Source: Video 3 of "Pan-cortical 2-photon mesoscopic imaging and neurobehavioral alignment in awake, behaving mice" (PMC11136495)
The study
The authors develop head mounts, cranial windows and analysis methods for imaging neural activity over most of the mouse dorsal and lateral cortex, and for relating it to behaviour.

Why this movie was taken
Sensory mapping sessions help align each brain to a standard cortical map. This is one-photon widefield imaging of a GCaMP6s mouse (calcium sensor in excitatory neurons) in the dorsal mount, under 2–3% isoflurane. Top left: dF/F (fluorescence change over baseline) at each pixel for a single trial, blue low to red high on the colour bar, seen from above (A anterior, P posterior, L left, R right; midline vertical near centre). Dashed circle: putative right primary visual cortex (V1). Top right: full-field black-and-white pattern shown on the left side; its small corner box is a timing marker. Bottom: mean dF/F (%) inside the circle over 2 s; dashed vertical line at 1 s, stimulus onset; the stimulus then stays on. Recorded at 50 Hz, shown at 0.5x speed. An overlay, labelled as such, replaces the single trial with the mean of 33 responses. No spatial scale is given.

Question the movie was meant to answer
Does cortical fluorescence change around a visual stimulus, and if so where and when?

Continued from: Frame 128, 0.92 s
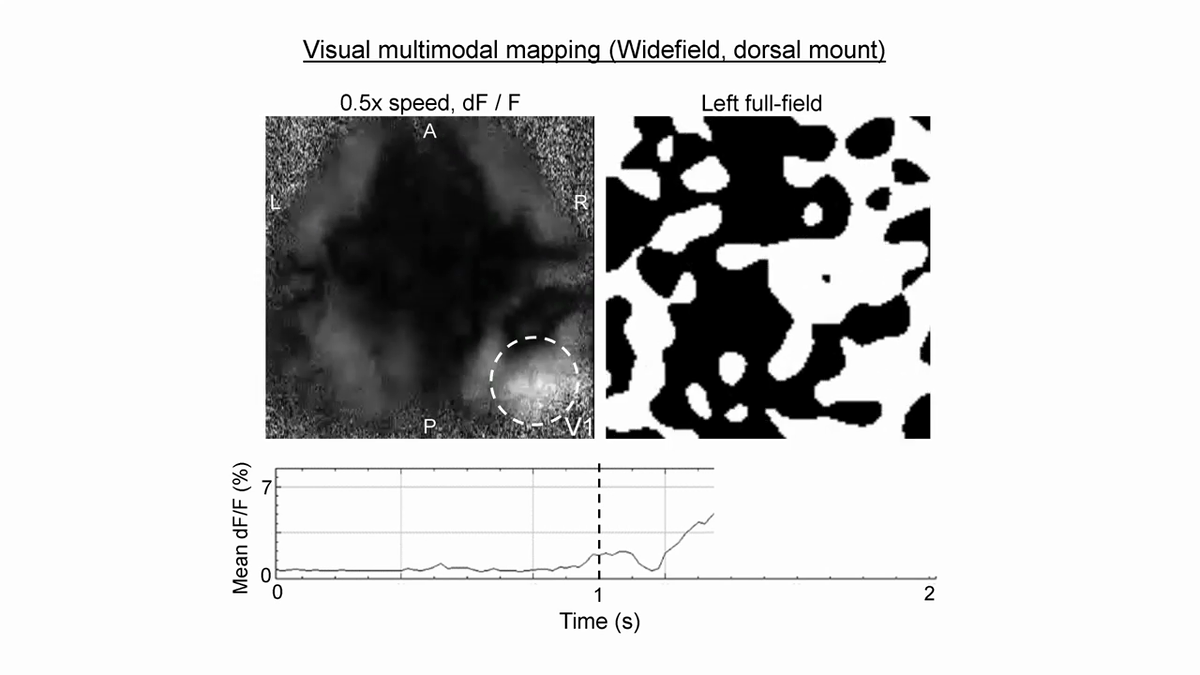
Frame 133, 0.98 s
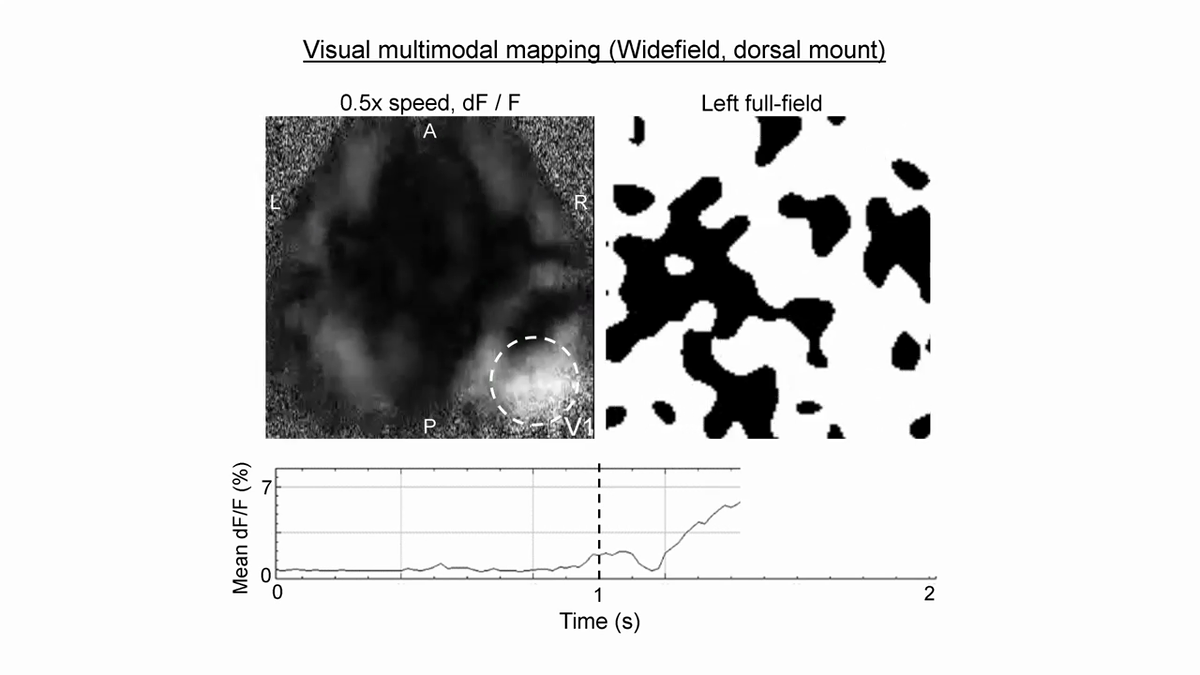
V1's probable response is still growing but slowing again: the circled mean goes from about 5% to just under 6% dF/F between 1.35 and 1.43 s on the trial clock, with most of the gain before a brief stall near 1.40 s. Continued spiking probably still adds calcium faster than GCaMP6s loses signal, but that margin is shrinking, perhaps as initial drive adapts or inhibition grows. The pattern becomes mostly white over this interval, yet GCaMP6s lag means this signal mainly reflects earlier images.

The active area also broadens. Signal strengthens at V1's medial border and just outside it, and remains at the anterolateral edge, while the anterior rim stays weak. This could be V1 recruiting neighbouring higher visual areas, although lateral spread within V1 or scattered light would look similar.

Left posterior cortex stays weakly active, narrowing toward an oblique band rather than growing with right V1, so tight callosal following looks less likely. The central midline remains quiet.

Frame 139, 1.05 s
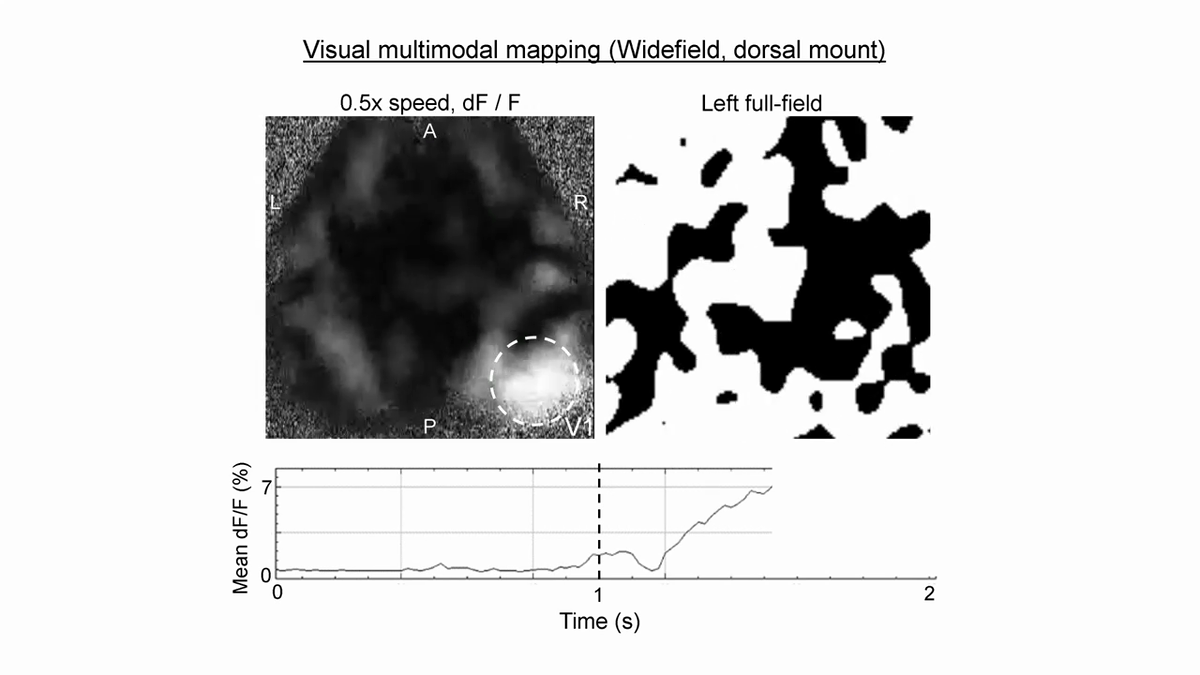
V1's probable response keeps growing, with the circled mean rising from just under 6% to about 7% dF/F between 1.43 and 1.53 s on the trial clock. This is about as fast as in the previous interval, so my suggestion that adaptation or inhibition was closing the margin looks premature. Excitatory neurons are probably still spiking enough for calcium and GCaMP6s signal to outpace decay, while the moving, reversing patches renew their input.

The climb pauses again near 1.49 s, after similar hesitations near 1.32 and 1.40 s. Spacing of 80-90 ms could reflect heartbeat-linked blood volume or motion, or rhythmic firing, but three small pauses could be noise.

The strongest activity remains in central and posterior-lateral V1, with signal also strengthening along its medial and anterolateral borders, consistent with higher visual areas. The right lateral patch ahead of V1 reappears; because it was also active before onset, it need not be visual. Left posterior cortex retains a clearer but much weaker oblique band.

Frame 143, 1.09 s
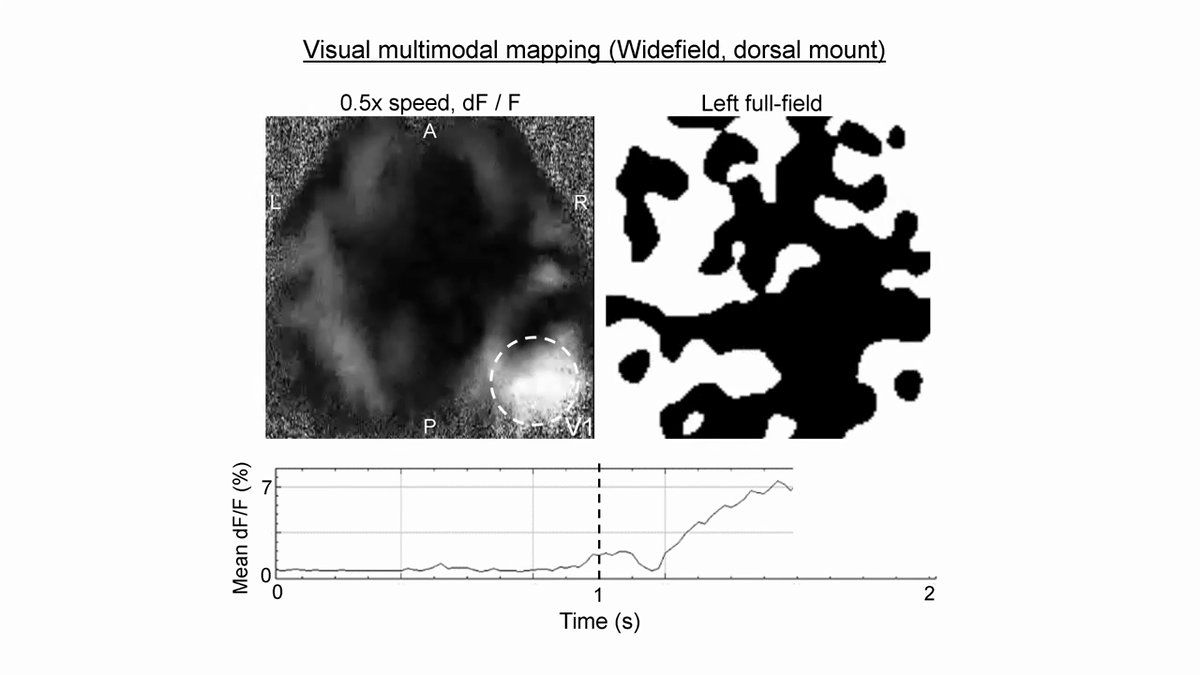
V1's response has stopped climbing, at least briefly. The circled mean reaches about 7.4% dF/F near 1.54 s on the trial clock, slips to about 6.8% by 1.58 s, then turns slightly upward. Calcium entry may now roughly balance GCaMP6s decay, perhaps through adaptation or inhibition, but one dip does not establish a plateau or the start of decline.

This is the fourth interruption at roughly 80-90 ms spacing, and the first clear fall, so chance noise looks less likely. A whisker-mapping trial of the same mouse on the same day carries a ripple of about 11 per second even before its stimulus, so the rhythm is probably not driven by vision. Pulsatile blood volume or motion is a reasonable guess, although about 8 heartbeats per second is more usual in mice under isoflurane (PMC11004241).

Activity stays concentrated in central and posterior-lateral V1, while the signal just medial to it weakens. In the left hemisphere, the oblique band strengthens and becomes continuous with lateral cortex. Its extent beyond likely visual areas, while V1 dips, favours background activity over a callosal copy of V1's response.

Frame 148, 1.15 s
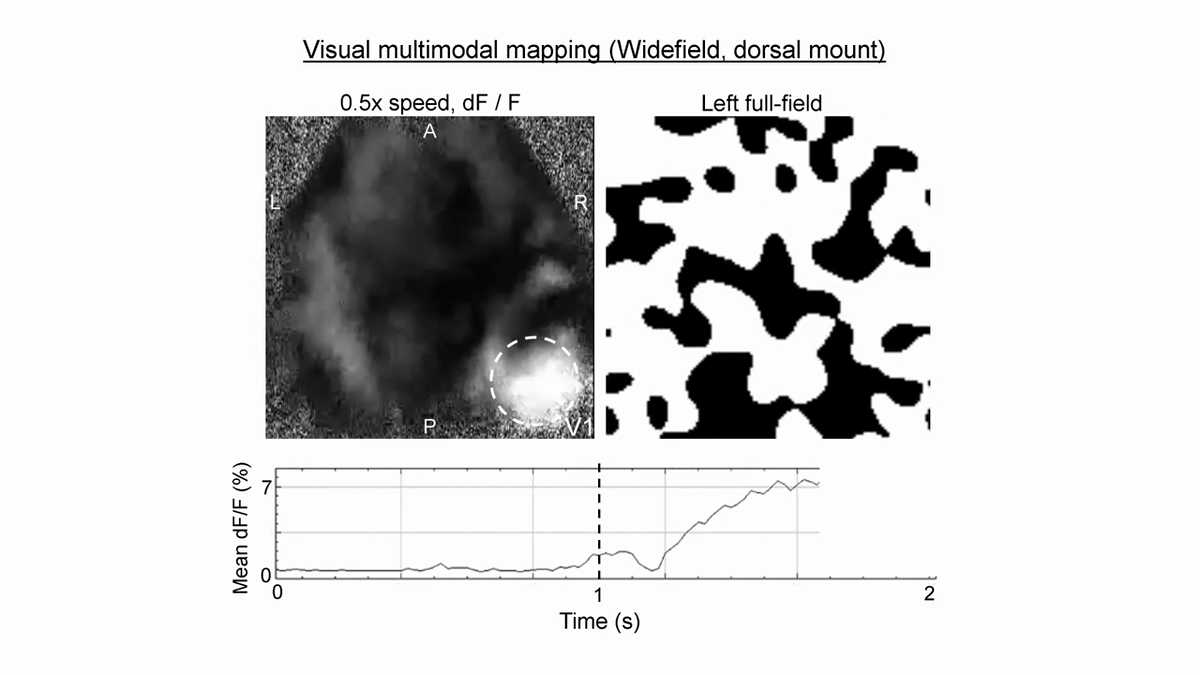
V1 is now holding its response near a plateau. The circled mean recovers from about 6.8% to 7.5% dF/F by 1.62 s on the trial clock, slips to about 7.3%, and ends with a slight upturn near 1.67 s. The new peak barely exceeds the one at 1.54 s, so my earlier guess that calcium entry roughly balances GCaMP6s decay gains support. V1 holds this level while the pattern goes from about half white to mostly white, as expected if the pooled signal mixes ON- and OFF-driven neurons and lags the images.

The ripple recurs about 80-90 ms after the last peak, strengthening the case for a regular rhythm, possibly heartbeat-linked, though the trace alone cannot identify its source.

Activity stays concentrated in central and posterior-lateral V1. The left band and the right lateral patch hold nearly steady at about 3.5-4% dF/F, while the left anterolateral zone loses definition as faint signal spreads toward the anterior midline. V1's sustained signal therefore does not follow that anterior change.

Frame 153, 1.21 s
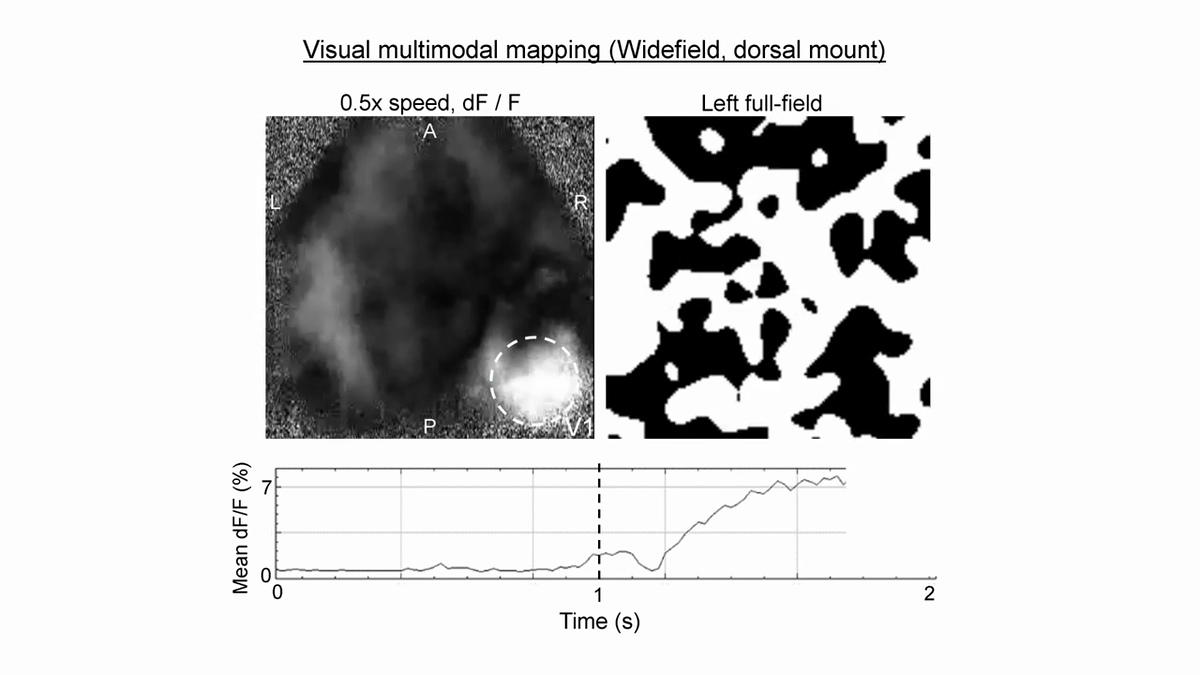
V1 is still near its plateau, drifting up only slightly. The circled mean reaches about 7.8% dF/F near 1.73 s on the trial clock, then drops to about 7.2% before a slight upturn at 1.75 s. Continued spiking under the reshaping pattern probably keeps calcium entry close to GCaMP6s decay.

The ripple continues. The larger peak near 1.73 s comes about 90-100 ms after the last one at 1.62-1.63 s, close to its earlier spacing. A smaller notch near 1.70 s splits this peak and could be noise, so the rhythm still looks physiological rather than visual.

The cortex flanking V1 barely changes: its medial border and anterolateral edge stay active on either side of a weaker gap at the anterior rim. These flanks could be higher visual areas, but light scattered from V1 can reach well beyond its source and could contribute.

The left lateral band strengthens from about 3.6% to 4.3% while the right lateral patch drops from about 4% to 1.7%; the anterolateral zones flicker without lasting change. The background again changes independently of V1.

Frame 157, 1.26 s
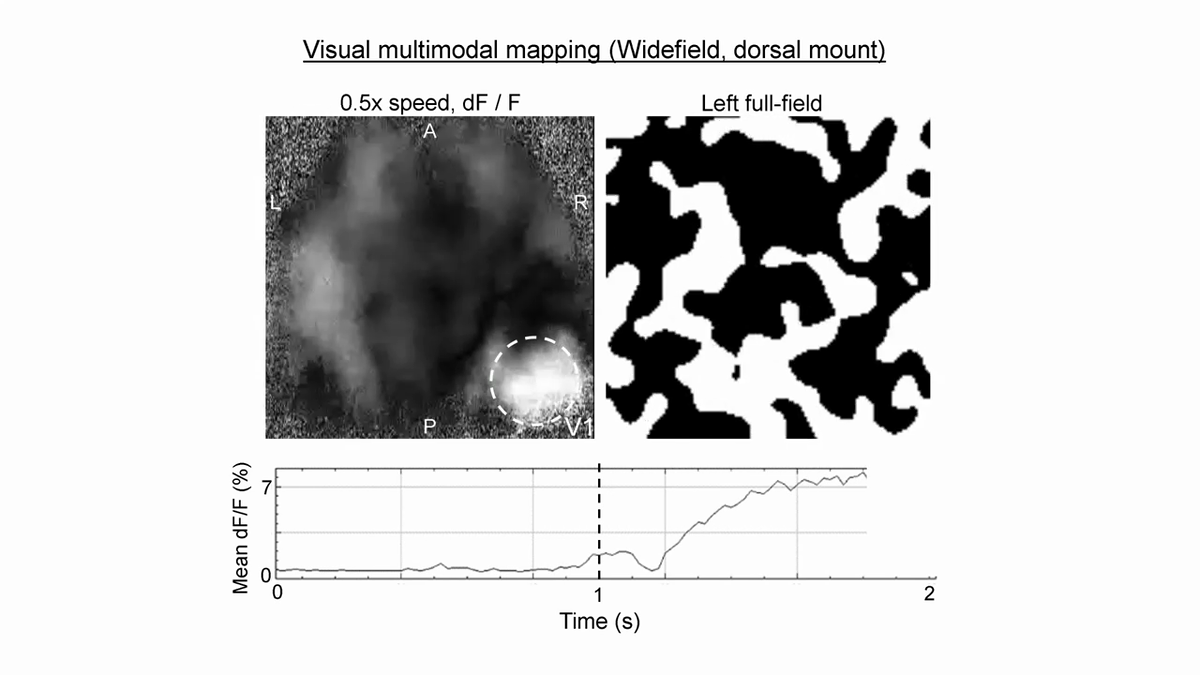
V1 is still gaining signal, but slowly. After its last dip to about 7.2% dF/F near 1.74 s on the trial clock, the circled mean climbs to about 8.1% by 1.80 s, then eases slightly. Successive peaks of roughly 7.4, 7.5, 7.8 and 8.1% suggest that what I called a plateau is really a slow climb, with calcium entry still slightly ahead of GCaMP6s decay. The pattern keeps rearranging, and its upper half turns mostly black, which probably continues to renew ON and OFF input.

The strongest activity remains in central V1, with weaker signal at its medial and anterolateral borders that starts to shrink. Meanwhile, both anterolateral zones and the left lateral band brighten, the band to about 5%, and signal appears farther back along the right lateral edge. Without its sign, this wider change could be a rise or a fall. A dark line of near-zero signal borders V1 medially and in front, so much of the cortex beyond it may lie below baseline while V1 stays well above.

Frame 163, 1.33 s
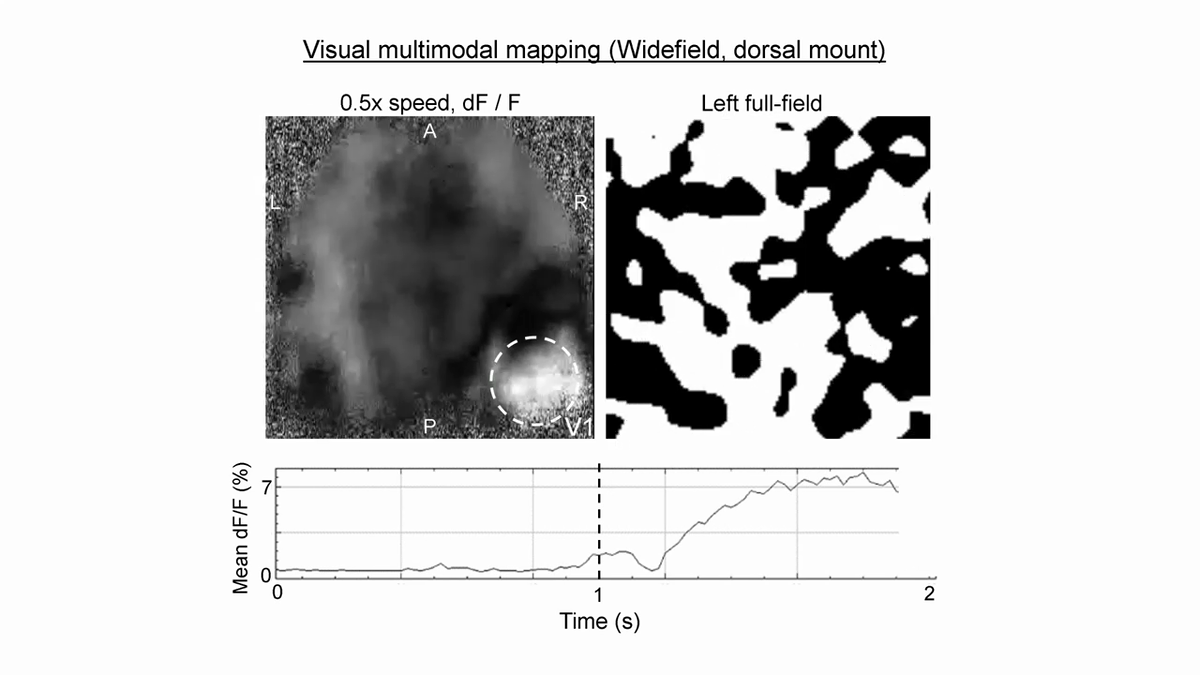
V1's response now falls back instead of continuing its slow climb. From its peak of about 8.1% dF/F near 1.80 s on the trial clock, the circled mean drops to about 7.2%, recovers slightly with the ripple near 1.88 s, then reaches about 6.6% by 1.91 s, the lowest since the dip at 1.58 s. Adaptation or inhibition may be reducing spiking although the pattern keeps changing. However, losing about 1.5% in roughly 0.1 s is quick for GCaMP6s decay while input continues, so blood volume, motion or another short fluctuation may deepen the fall.

V1 stays the most active region, but its strongest signal shrinks toward the centre and posterior-lateral part, and its medial flank weakens from about 3.3% to 2.4%. The near-zero line beside it moves in toward V1, while the central cortex and both anterolateral zones beyond the line brighten. If that cortex is below baseline, it is falling at the same time as V1, and one broad downward shift could explain both. If it is above baseline, the two diverge; the display cannot decide. The left lateral patch weakens, leaving a narrow oblique posterior band.

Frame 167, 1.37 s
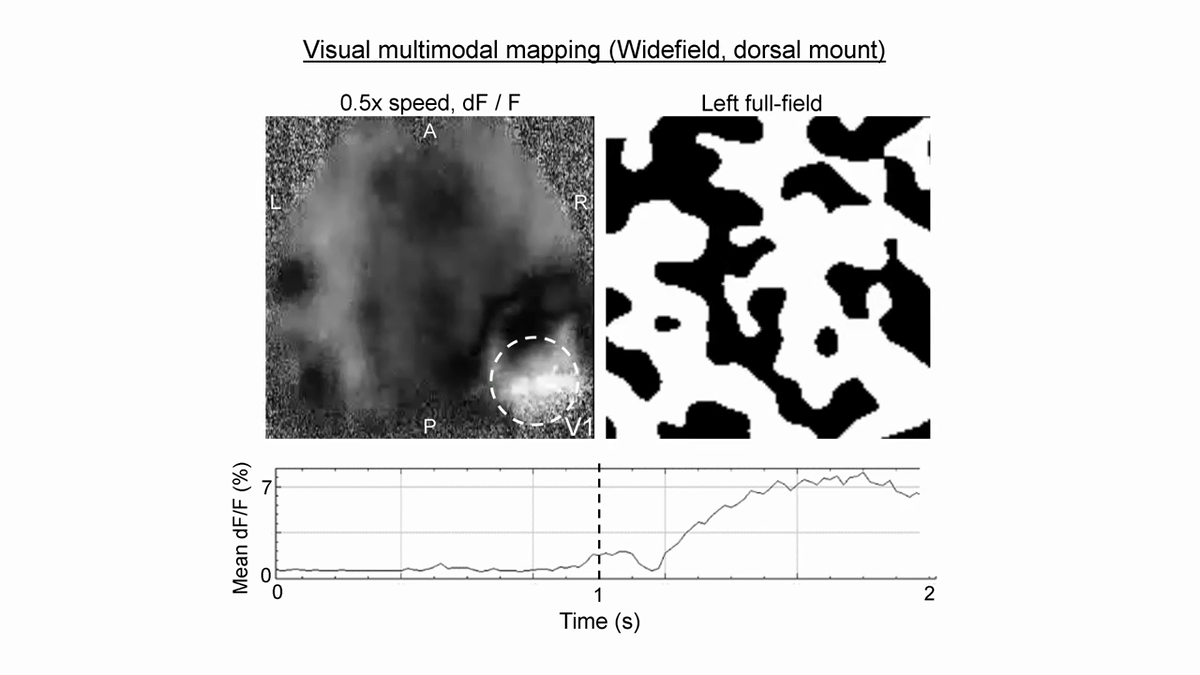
V1's decline slows and then pauses: the circled mean falls from about 6.6% to 6.2% dF/F near 1.94 s on the trial clock, then turns up to about 6.5%. V1 keeps roughly three-quarters of its peak signal, so excitatory neurons are probably still spiking to the reshaping pattern, at a lower rate than before. The upturn arrives about 80-90 ms after the last ripple peak and is no larger, so it does not show recovery.

The loss within V1 is uneven. Its strongest signal narrows to a band across its central and posterior-lateral part, and its medial flank keeps shrinking as the near-zero line presses inward. The anterolateral flank brightens again, so low signal in the cortex ahead now separates active zones. Surround inhibition or a local blood-volume increase could contribute, but the dark band could also simply be where V1's rise meets a change of opposite sign.

Both anterolateral zones and much of the cortex outside V1 brighten slightly. Because their sign is hidden, this does not show that V1's drop is its own: a cortex-wide fall would look the same.

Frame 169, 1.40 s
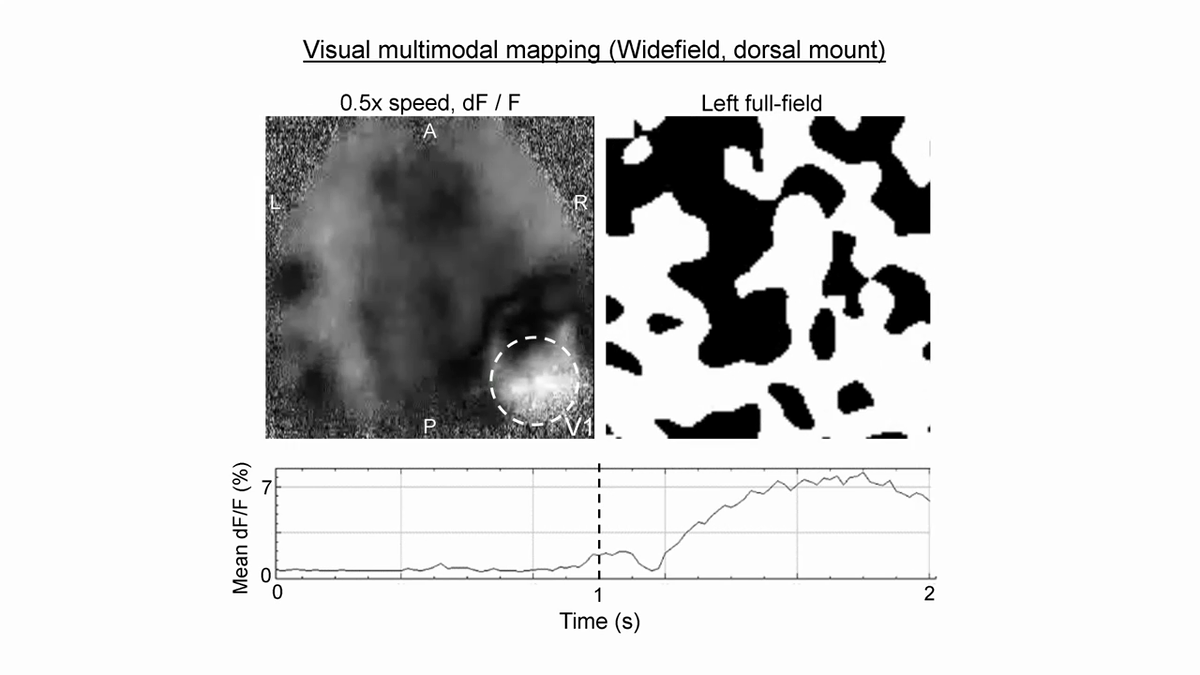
V1's decline resumes, so the upturn in my last note was only another ripple. The circled mean slips from about 6.5% to 5.9% dF/F by 2.0 s, where the single-trial trace ends. The stimulus is still on and its patches keep merging and splitting, so this fall is not a response to stimulus offset.

V1 has lost roughly 30% of its evoked signal in 0.2 s. That is at least as fast as GCaMP6s usually decays in other work without new spikes, so my earlier inference of continued spiking at a lower rate looks less secure. Spiking may have nearly stopped, as in a brief burst under isoflurane, rising blood volume may hide ongoing activity, or a broad downward shift shared with other cortex may be added to a response that continues.

The remaining signal stays in central and posterior-lateral V1, with its anterolateral flank still active and near-zero cortex ahead. Other regions barely change. This location and V1's level, far above its pre-stimulus baseline, support a visual response, but repeated trials must confirm it.

